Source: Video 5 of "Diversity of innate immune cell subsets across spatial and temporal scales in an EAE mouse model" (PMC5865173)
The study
The authors induce experimental autoimmune encephalomyelitis (EAE, a mouse model of multiple sclerosis) by MOG immunisation in Thy1-CFP//LysM-EGFP//CD11c-EYFP reporter mice. They follow innate immune cells and axons using flow cytometry, histology and repeated two-photon imaging through a spinal cord window.

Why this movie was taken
It belongs to a set of live recordings used to describe the morphology and motility of fluorescent immune cells in the dorsal white matter of the spinal cord. Single multicolour panel, pseudo-coloured and contrast-enhanced. Cyan: CFP axons. Green: LysM-EGFP cells (a reporter for neutrophils, monocytes and monocyte-derived cells). Yellow: CD11c-EYFP cells (mostly microglia in this tissue, according to the authors' cytometry). Red: blood vessels. In the paper's intravital figure, blue is collagen of the dura. The file has 50 frames; the day after induction, frame interval and scale are not given, and the EAE treatment of this particular animal is inferred from the text.

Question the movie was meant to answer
What shapes do the green and yellow cells have, and do their shapes or positions change over time near axons and vessels?

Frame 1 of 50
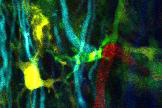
This is dorsal spinal cord white matter, where CFP-labelled axons, probably mostly ascending sensory fibres, run along the cord among resident microglia and capillaries. Microglia normally keep a small body in place and survey the tissue with fine, motile processes, while neutrophils and monocytes largely stay in the blood. In EAE, myelin-reactive T cells trigger inflammation that activates microglia and recruits LysM-positive myeloid cells across vessel walls. The movie asks whether these populations differ in shape and movement beside axons and vessels.

At the start, two CD11c-EYFP cells lie between the axons. One has a large, compact body with a few short, stout processes, and the other has an irregular, curved body tapering toward the first. Both suggest activated microglia, though shape and CD11c alone cannot exclude dendritic cells or macrophages. A LysM-EGFP structure abuts the vessel and extends branched arms across the axons, looking more like a monocyte-derived or perivascular cell than a round neutrophil; it could be more than one cell. Its EYFP-like patch may mean co-expression or EGFP/EYFP spectral overlap. The CFP axons appear continuous, without obvious beading, and two converge in a Y that could be a branch point or a crossing. Motility cannot yet be judged.

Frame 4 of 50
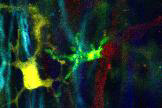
The cells hold their positions while the optical plane most likely shifts through the tissue, so this interval reveals their three-dimensional architecture rather than migration. The CFP axons fade together without fragmenting, the upper CD11c-EYFP cell dims in place and a different vessel branch comes into view. Loss of axons or reporter expression would not coordinate these changes across unrelated structures.

At the new depth, the LysM-EGFP cell shows a fuller arbor: its thick, bright portion remains against the vessel while thin branches spread around the axon junction. That form argues further against a rounded neutrophil and fits a monocyte-derived or perivascular macrophage, though a ramified microglia-like cell remains possible. The compact CD11c-EYFP cell keeps its large body, and its thin process away from the vessel becomes clearer; growth of that process cannot be inferred.

One change does not follow depth. In the first frame a long EGFP strand lay over the upper course of the vessel; it was gone by the next, while the axons were still nearly sharp. One or more LysM-EGFP cells passing quickly along that vessel would fit, but a single frame cannot show their movement.

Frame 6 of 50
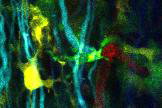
The axons have survived intact: the CFP fibres return together along their earlier courses, unbroken and without obvious beading, which strengthens the view that their fading was a change of focal depth. The two converging fibres sharpen in the same plane and meet one main trunk, making a true axonal branch somewhat more plausible, though closely apposed axons could look the same.

The LysM-EGFP cell keeps its stout, vessel-side portion and its long arm toward the CD11c-EYFP cells, so it remains anchored over this interval. Its branches around the axon junction drop out abruptly as the axons sharpen, so they probably lie at another depth, with the cell spreading over or under the fibres, rather than having retracted.

The upper CD11c-EYFP cell regains its bright, lobed body in the same place, ruling out lasting reporter loss. The compact cell also stays put; its thin lower process is probably out of plane. No migration is evident.

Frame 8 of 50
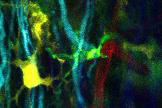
The CD11c-EYFP and LysM-EGFP cells both stay anchored, and any activity in them is confined to their processes. The compact CD11c-EYFP cell keeps its thick body among the axons while its thin lower process returns and its vessel-facing process looks more tapered and forked. Because the descending vessel also sharpens, a small depth shift probably accounts for much of this, supporting the earlier view that the lower process had not retracted. Fine-tip extension remains possible: microglia elsewhere remodel their processes while the body stays still. A swollen body with stout, branching arms fits an activated microglial cell better than a migrating dendritic cell.

The LysM-EGFP cell still bridges the vessel and axon junction, with one short arm hugging the vessel and the long arm ending near the CD11c-EYFP cells. A fine branch below the junction becomes visible again, as expected if it lay out of plane. This stable arbor favours a resident-like, monocyte-derived or perivascular cell over a crawling neutrophil. The CFP axons remain continuous beside it.

At the far end of the descending vessel, a faint EGFP patch enters from the edge of the field and advances slightly, perhaps a myeloid cell in or on the vessel.

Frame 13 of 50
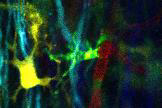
A small LysM-EGFP cell is crawling along the descending vessel toward the branched LysM-EGFP cell. Its EGFP band advances in every frame, covering about two vessel widths over this interval, while the fixed cells and axons show only a small common tissue shift. The vessel dye drops to about half where the band lies, so the cell probably displaces plasma inside the lumen rather than lying over the vessel. In mice with EAE, monocytes crawl along the luminal wall of spinal cord vessels (PMC5332504); here a neutrophil is equally possible.

The branched LysM-EGFP cell and the CD11c-EYFP cells remain anchored. The LysM-EGFP arbor fills in around the axon junction, joining the vessel-side portion to the long arm, just as one CFP branch fades. This reverses the earlier loss and supports one cell draped over or under the axons, though some local spreading is possible.

The CD11c-EYFP cells come close through processes: the upper cell's tail reaches the compact cell's upper arm as a nearly continuous strand. A faint thread from the compact cell's vessel-facing process also appears to reach the EYFP-like tip beside the LysM-EGFP arm. That tip may therefore be microglial, placing the two cell types in close apposition, but true contact is unresolved.

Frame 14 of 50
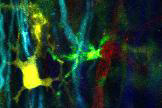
The small LysM-EGFP cell keeps crawling up the descending vessel while the other immune cells stay anchored. Axons, vessel and cells shift together sideways because the tissue moved, but the EGFP patch also advances along the vessel relative to them, by a little under half a vessel width. The vessel dye is again low at the patch. A fixed process overlying the vessel would not advance, so an adherent cell, probably in the lumen, fits better.

The compact CD11c-EYFP cell keeps its body, vessel-facing process and forked lower process. Its link with the upper cell weakens, as the upper cell's tail now fades before reaching the arm below. Fine processes could have withdrawn, but a slight depth change is likelier, because the LysM-EGFP signal around the axon junction also thins while the CFP branches sharpen. The nearly continuous strand noted earlier is therefore not evidence of stable contact.

The branched LysM-EGFP cell still abuts the vessel and reaches past the axons, with its EYFP-like tip in place. The CFP axons remain continuous.

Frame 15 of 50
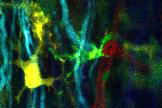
The small LysM-EGFP cell advances another step along the vessel and now lies as a short patch along one edge, with dye passing beside it. After allowing for the tissue shift, its step matches the previous ones, so it is crawling rather than being carried by tissue movement. This position fits a leukocyte flattened against the luminal wall, though a cell just outside the wall is not fully excluded.

The CD11c-EYFP and branched LysM-EGFP cells remain anchored, and their changes are mostly in which fine processes lie in the optical plane. The upper CD11c-EYFP cell's tail again approaches the compact cell's upper arm as a thin, nearly continuous strand. Its fading one frame earlier was therefore probably not withdrawal, and the two cells' processes lie close together, although contact remains unproven.

The branched LysM-EGFP cell keeps its vessel-side portion and its short arm along the vessel, while the distal part of its long arm dims without changing course. CFP axons sharpen at the same time and a thin fibre is clear between this cell and the vessel, so a depth change explains the dimming better than retraction.

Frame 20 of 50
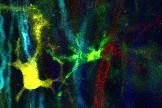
The small LysM-EGFP cell crawls up the rest of the straight vessel segment and reaches the vessel-side end of the large branched LysM-EGFP cell. Its pace has been nearly constant since it entered the field, a little under half a vessel width per frame, while axons and neighbouring cells barely shift. Blood flow would carry an unattached cell across the field almost at once, so this one must be adherent. The vessel dye is displaced wherever it lies, which favours the lumen. This fits the intraluminal crawling of monocytes or neutrophils seen in other inflamed vessels, as a leukocyte searches the endothelium; exit from the vessel is not shown.

The branched LysM-EGFP cell stays put; its fine oblique process shows best when the axons blur, as expected at another depth. The compact CD11c-EYFP cell's upper arm and vessel-facing base look fuller even when the axons are sharp, suggesting modest reshaping, though slight axial drift remains possible. Its thread to the EYFP-like tip persists, strengthening the case that this tip is its own process.

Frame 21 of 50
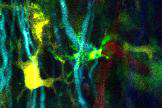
The crawling LysM-EGFP cell reaches the turn of the vessel and comes alongside the branched LysM-EGFP cell. Its signal leaves the straight segment and appears on the near half of the rounded vessel profile, where the vessel dye dims, so it still seems to occupy the lumen. A short, mixed-signal point reaches from the branched cell's base onto the vessel edge just below. That point was already present whenever the axons were sharp, before the crawler arrived, so it is probably a perivascular process of the branched cell.

The branched LysM-EGFP cell and the CD11c-EYFP cells remain anchored, and most other changes are a depth shift. The CFP axons sharpen, the thin fibre near the vessel and a side branch of the vessel return, and the LysM-EGFP cell's oblique process below the axon junction fades. The compact CD11c-EYFP cell's upper arm and vessel-facing base look slimmer again, so the fuller shape I read as modest reshaping was probably mostly depth. The thread to the EYFP-like tip survives the shift, keeping that tip plausible as part of the CD11c-EYFP cell.

Across the vessel, a hooked EYFP-like process is seen again with the axon plane, probably from another CD11c-EYFP cell, beside diffuse EGFP signal.

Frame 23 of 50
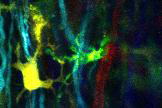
The crawling LysM-EGFP cell lingers at the turn of the vessel, pressed against the side held by the branched LysM-EGFP cell. EGFP fills the near half of the rounded vessel profile, and the dye there falls to its lowest level. The signal stays when the axons blur, so depth does not explain it. Along the straight segment this cell advanced in every frame; here it has slowed, paused or turned along the depth axis. The mixed-signal point beneath it fades as the axons blur, as a process at the axon depth would.

The branched LysM-EGFP cell may be making small changes at its tips while its body stays anchored. Before the axons blur, the far end of its long arm gains a small rounded tip, which broadens into a blunt hook near the CD11c-EYFP cells. This could be probing, but a slight tilt in depth could also reveal it.

The later change is mainly focal: the axons, vessel side branch and hooked EYFP-like process fade together as the main vessel and the oblique LysM-EGFP process strengthen. That process now reaches close to the compact CD11c-EYFP cell's thread, a second place where the two cell types come close, though contact is unproven. Both CD11c-EYFP bodies hold their place.

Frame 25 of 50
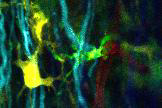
The crawling LysM-EGFP cell is still at the turn of the vessel, beside the branched LysM-EGFP cell. Its EGFP continues to cover the near half of the rounded vessel profile while the axon focus swings back, so it has nearly stopped or is moving mainly in depth. Leukocytes elsewhere can arrest before leaving a vessel, but no crossing of the wall is visible. The mixed-signal point below returns with the axon plane, as expected for a process of the branched cell.

The branched LysM-EGFP cell and both CD11c-EYFP cells hold their territories, and most other changes reverse the last depth shift. The CFP axons sharpen, still continuous, while the vessel's side branch and the hooked EYFP-like process return, and the LysM-EGFP branches around the axon junction fade.

The blunt hook on the LysM-EGFP long arm thins to a taper as the axons sharpen, which weakens the case for tip probing. The stretch just behind it, beside the EYFP-like tip, then becomes thicker and brighter. Cytoplasm may be shifting back along the arm, but depth could produce the same pattern. The compact cell's thread persists, and the LysM-EGFP oblique process still approaches it, so the close apposition outlasts this shift.

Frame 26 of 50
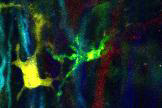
The LysM-EGFP cell is a single branched cell woven around the axon junction, and this depth shift exposes more of its arbor without any migration of its body. As the CFP axons, the upper CD11c-EYFP body, the vessel side branch and the hooked process fade together, its vessel-side portion joins the long arm, two short upper branches and the oblique process in one continuous network. The oblique process now extends past the compact cell's vessel-facing process to a small knob, possibly a probing tip, though its growth cannot be inferred from one step.

The crawling LysM-EGFP cell remains on the near side of the vessel turn. Its signal there is as strong as in the axon plane, so it extends through depth and has barely advanced. The mixed-signal point below it disappears with the plane, again behaving as a separate, persistent structure.

The long arm's signal is more even, so the cytoplasmic shift I suggested earlier was probably a depth effect. A diffuse EGFP patch returns beside the upper vessel at this depth; it lies to one side of the vessel and is not the strand seen over the vessel at the start. The compact CD11c-EYFP cell keeps its thick body and stout arms, consistent with a stationary activated microglial cell.

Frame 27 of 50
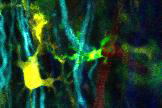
The crawling LysM-EGFP cell moves on at the turn of the vessel. EGFP drops in the near half of the rounded profile, where it had lingered, and rises in the far half, so the cell is probably passing away from the branched LysM-EGFP cell across the lumen or into a branch. At the same time the mixed-signal point under the profile reaches farther down the vessel than it did in earlier axon-focused frames, a possible extension of the branched cell's perivascular process.

The branched LysM-EGFP cell and both CD11c-EYFP cells stay anchored as the depth shift reverses in a single step. The CFP axons return unbroken and without obvious beading, so close contact with this myeloid cell is not visibly damaging them. LysM-EGFP signal remains on both sides of the axon junction while its upper branches and oblique process fade, which suggests the cell straddles the fibres and bridges them mainly at another depth. The knob on the oblique process vanishes with it, so the probing tip I suggested has no support as an event.

The upper CD11c-EYFP cell's tail meets the compact cell's upper arm in both planes, first as a broad, dim band and now as a thin strand. That strengthens the case for closely apposed processes, possibly touching. The compact cell's thread still reaches the EYFP-like tip, and the hooked process across the vessel returns with the axons.

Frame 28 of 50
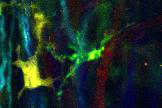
The branched LysM-EGFP cell reaches down through the tissue as well as across it, and another depth shift exposes that deeper or shallower part of its arbor while every anchored body stays put. As the central CFP axons fade together, the cell's upper branches and oblique process return, and the knob reappears at or just beyond that process's tip. Its return supports a lasting ending, or a small separate structure there, over a new probing tip. The EYFP-like patch in the vessel-side portion survives both planes, so it belongs to this cell or something very close to it; co-expression and spectral overlap both remain possible.

The crawling LysM-EGFP cell is only faintly visible at the vessel turn, partly still in the far half of the profile. Depth and onward movement cannot be separated in this one step.

The compact CD11c-EYFP cell shows arms on its side away from the vessel, including a thin lower one, giving a multipolar form that fits an activated microglial cell. Its thread and the EYFP-like tip dim together with the LysM-EGFP long arm, so which cell owns the tip is still unresolved.

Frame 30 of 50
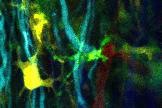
The crawling LysM-EGFP cell leaves the side of the vessel turn held by the branched LysM-EGFP cell: only weak EGFP remains, now at the far edge of the rounded vessel profile. Below the profile, the branched cell's short point on the vessel has become thicker and brighter than in any earlier axon-focused frame. This may be real growth of a perivascular process, or a cell settling there.

The branched LysM-EGFP and CD11c-EYFP cells stay anchored while the optical plane moves back to the axons in two steps, and the intermediate depth helps show which process belongs to which cell. The LysM-EGFP long arm first brightens along its whole bent course, continuing past the EYFP-like tip toward the upper CD11c-EYFP cell's tail. Its distal stretch then fades as the CFP axons sharpen, leaving a false blunt end rather than a retraction. The EYFP-like tip stays on the arm's flank, with the thread running back to the compact CD11c-EYFP cell. I left its ownership open last time, but a microglial process touching or passing close to the arm now looks likelier.

The upper CD11c-EYFP cell's body shows a dark, rimmed hollow, sharper than the paler area seen there near the start. Since cytosolic EYFP usually fills the nucleus too, this could be a vacuole or a gap between lobes.

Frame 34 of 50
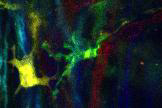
A LysM-EGFP patch now builds up on the vessel just below the branched cell's stout end. Once the axons are sharp it extends farther down the vessel than the short point seen there at the start, so depth alone does not explain it. It could be an outgrowth of the branched cell's perivascular process or a small myeloid cell stopped at the wall. Meanwhile the crawling cell's EGFP clears from the rounded vessel profile, so that cell has probably moved on out of the plane; whether the new patch is related to it is unknown.

The branched LysM-EGFP cell and both CD11c-EYFP cells remain anchored, and a large, abrupt depth shift at the end reveals another level of their arbors. The CFP axons fade together as the LysM-EGFP branches around their junction brighten. Its long arm ends in a small knob near the upper CD11c-EYFP cell's tail, while the oblique process again reaches its own knob, so both look like recurring endings rather than new probing. The EYFP-like tip disappears while the long arm beside it remains, which further supports the tip being a separate process, probably microglial.

The hollow in the upper CD11c-EYFP body persists until the shift. An oblique vessel branch is now visible with a thin, mixed-signal process along its edge, starting near the LysM-EGFP cell's upper arm; continuity is uncertain. The compact CD11c-EYFP cell keeps its multipolar form.

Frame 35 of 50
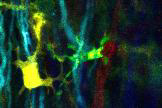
The LysM-EGFP cell grips the vessel at a bend or branch point. As the plane swings back to the axons in one step, the vessel shows a rounded profile where the oblique branch had been, so the vessel probably turns through depth here. The cell's vessel-side end meets this profile with one short arm above, while the EGFP patch below is now rounded and set slightly apart. No such patch lay there in the early frames at similar axon focus, so it is a real addition: a process the cell has extended along the wall, or a small separate myeloid cell. The mixed-signal process along the oblique branch disappears with that branch, so its continuity stays unresolved.

The compact CD11c-EYFP cell's thread returns as a curved strand reaching the EYFP-like tip on the LysM-EGFP long arm, the clearest support yet that the tip is microglial. The upper cell's tail again meets the compact cell's upper arm. Its hollow is still visible as a dark notch, with only a faint rim on the side toward the neighbouring axons. The CFP axons return unbroken, and all large bodies shift together with the tissue, with no migration.

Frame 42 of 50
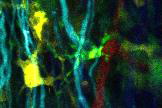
The branched LysM-EGFP cell and both CD11c-EYFP cells keep their places as the plane wavers and settles on the axons. The CFP fibres end sharp and unbroken, and the thin one again curves up to the underside of the LysM-EGFP cell, so this cell probably lies across several axons without visibly harming them.

The EGFP patch below the vessel turn persists in place. It dims when the plane leaves the axons but returns each time they sharpen, well above its early level, so it is a newly settled structure rather than a crawling cell. It looks somewhat weaker by the end of this interval. A perivascular process of the branched cell or an arrested myeloid cell would both fit.

The LysM-EGFP long arm fades in this plane, but the EYFP-like tip and its thread to the compact CD11c-EYFP cell persist. With the opposite pattern seen earlier, this makes a microglial process passing close to the arm the best reading.

The hollow in the upper CD11c-EYFP cell is clearest when the axons are sharpest, so it is a lasting feature at this depth. It could be a vacuole or a space wrapped by processes; engulfment is not shown. The dimmer link to the compact cell probably reflects depth.

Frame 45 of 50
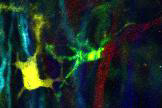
The branched LysM-EGFP cell sits at a vessel branch point, which the depth changes now separate more clearly. With the axons sharp, a side branch runs from the junction away from the cell; one step later it is lost, and a different oblique branch joins the descending trunk. A true branch point therefore fits better than the simple bend I favoured. The cell keeps its stout end against the wall here, a position that suits perivascular surveillance, though its function is not shown. The thin process along the oblique branch returns with a gap before the cell's upper arm, so it is more likely a separate structure.

The LysM-EGFP branches around the fading CFP axons and the oblique process reappear as before. The long arm's far end is somewhat brighter than it was at a similar axon focus, then broadens into a knob as the plane shifts; slight tip remodelling is possible, but depth remains likelier. Both CD11c-EYFP cells stay put, their processes again nearly continuous.

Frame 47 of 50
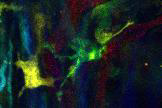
A second perivascular cell probably sits at the vessel branch point, revealed as the plane moves onto the axons and then swings far away in one step. As the CFP axons fade, a rounded, mixed EGFP/EYFP-like body appears just above the branched LysM-EGFP cell, sending a slender process with a small forked end along the oblique vessel branch. This supports the thin process seen there earlier being a separate structure, and now gives it a likely cell body. The body could be a monocyte-derived cell expressing both reporters, a perivascular macrophage or an activated microglial cell; spectral overlap remains possible. Its sudden appearance with the new plane argues against arrival by migration.

The LysM-EGFP cell keeps its compact EYFP-like patch, while its oblique process shows a thicker stretch and still points to the same knob; depth explains this better than cytoplasm moving outward. The compact CD11c-EYFP body stays put, while its thread and the EYFP-like tip drop out with the axon plane.

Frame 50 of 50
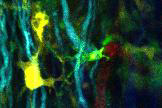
The anchored immune cells end the movie where they began: both CD11c-EYFP cells and the branched LysM-EGFP cell have held their territories, and their shapes vary mainly with depth. While the plane stays away from the axons, the second cell at the vessel branch point changes from a rounded body to a wedge that thickens into its process. Slight reshaping is possible, but the overall dimming suggests slow drift in depth.

One abrupt step then restores the CFP axons, unbroken, along with the hollow in the upper CD11c-EYFP cell and its strand toward the compact cell. The LysM-EGFP cell's stout end forks against the rounded vessel profile. Its short upper arm is still joined by a dim neck, as in many earlier axon-focused frames. Below, only the short mixed-signal point remains: the EGFP patch that had stood there is gone, so that process has probably been withdrawn or that cell has left.

Overall, two kinds of myeloid behaviour share this vessel. Stationary cells, probably activated microglia and an anchored perivascular myeloid cell, hold the tissue, while a small LysM-EGFP cell crawled along the vessel, probably inside it, lingered beside the anchored cell and moved on. Its track advanced through changes of focus, so depth cannot account for it. Entry into the tissue was not seen.

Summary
In this dorsal white matter, resident-like CD11c-EYFP cells, probably activated microglia, and a branched LysM-EGFP cell at a vessel branch point share the space between CFP axons. From frame 1 to 50 their bodies stay in place. Tissue movement and repeated depth shifts (abrupt at frames 26–30, 34–35 and 45–50) explain most apparent changes in them, because unrelated structures fade and return together.

A small LysM-EGFP cell does migrate. It enters at the far end of the descending vessel by frame 7 and crawls to the branch point by frame 20, advancing a little under half a vessel width per frame for about six vessel widths. Vessel dye drops to about half where it lies, so it is probably inside the lumen. It lingers beside the branched cell (frames 21–26), shifts to the far side of the vessel profile (frames 27–30) and is gone by about frame 32.

The shifted planes (frames 26, 34, 47) show the branched cell's arms around the axon junction and a second mixed-signal body on the vessel. The CFP axons return unbroken, without obvious beading, each time. From frame 27 an EGFP patch builds up on the vessel below the branched cell's stout end, is clear in frames 33–44, and is absent at frame 50. Because axon-focused frames before 27 lack it, this is probably real process growth and withdrawal, or a cell that stopped and left. The branched cell's long arm also weakens slowly, where depth drift remains possible.

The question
The movie answers both parts, though unevenly. The compact CD11c-EYFP cell has a thick body with several stout, branching arms (frames 14, 34); the upper one is lobed with a tail toward it (frames 25, 50). The main LysM-EGFP cell is branched, abuts the vessel and spans the axon junction (frames 14, 34), unlike a round neutrophil. None of these bodies migrates. The small LysM-EGFP cell changes position steadily along the vessel (frames 7–20), and the patch at the branched cell's foot changes shape (frames 25, 37, 50). Other fine changes are not separable from depth. Without interval or scale, absolute speeds cannot be measured, and morphology cannot settle identity.

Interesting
First, the crawling cell slows just where the branched LysM-EGFP cell holds the vessel, and a patch then forms on the wall there. Intraluminal monocyte crawling is increased in spinal cord vessels of mice with EAE (PMC5332504). Crawling is nearly certain and a luminal position likely; any exchange between the two cells is a guess. Faster volumetric imaging with an endothelial label and Ly6G or CCR2 markers would test it.

Second, a thin process from the compact CD11c-EYFP cell reaches the LysM-EGFP long arm (frames 25, 35, 50). It could be microglial contact with a perivascular myeloid cell. Apposition is likely; contact is uncertain. Correlative electron microscopy would test it.

Third, the upper CD11c-EYFP cell shows a dark, rimmed hollow at the axon plane (frames 30, 42, 50), where frames 2–8 show a paler, less sharply bounded area. It could be a phagocytic vacuole, or a space between lobes or wrapped by processes. I am fairly sure of the hollow and unsure of its cause. Lysosomal and myelin labelling in three dimensions would distinguish these.

Fourth, a compact EYFP-like patch persists within the LysM-EGFP cell's vessel-side portion (frames 1, 14, 34, 50). The same two reporters are co-expressed by some monocyte-derived cells in glioblastoma (PMC4872227). Ingested or autofluorescent material and spectral overlap are alternatives, especially since EGFP display is saturated there. Single-reporter controls and spectral unmixing would help.

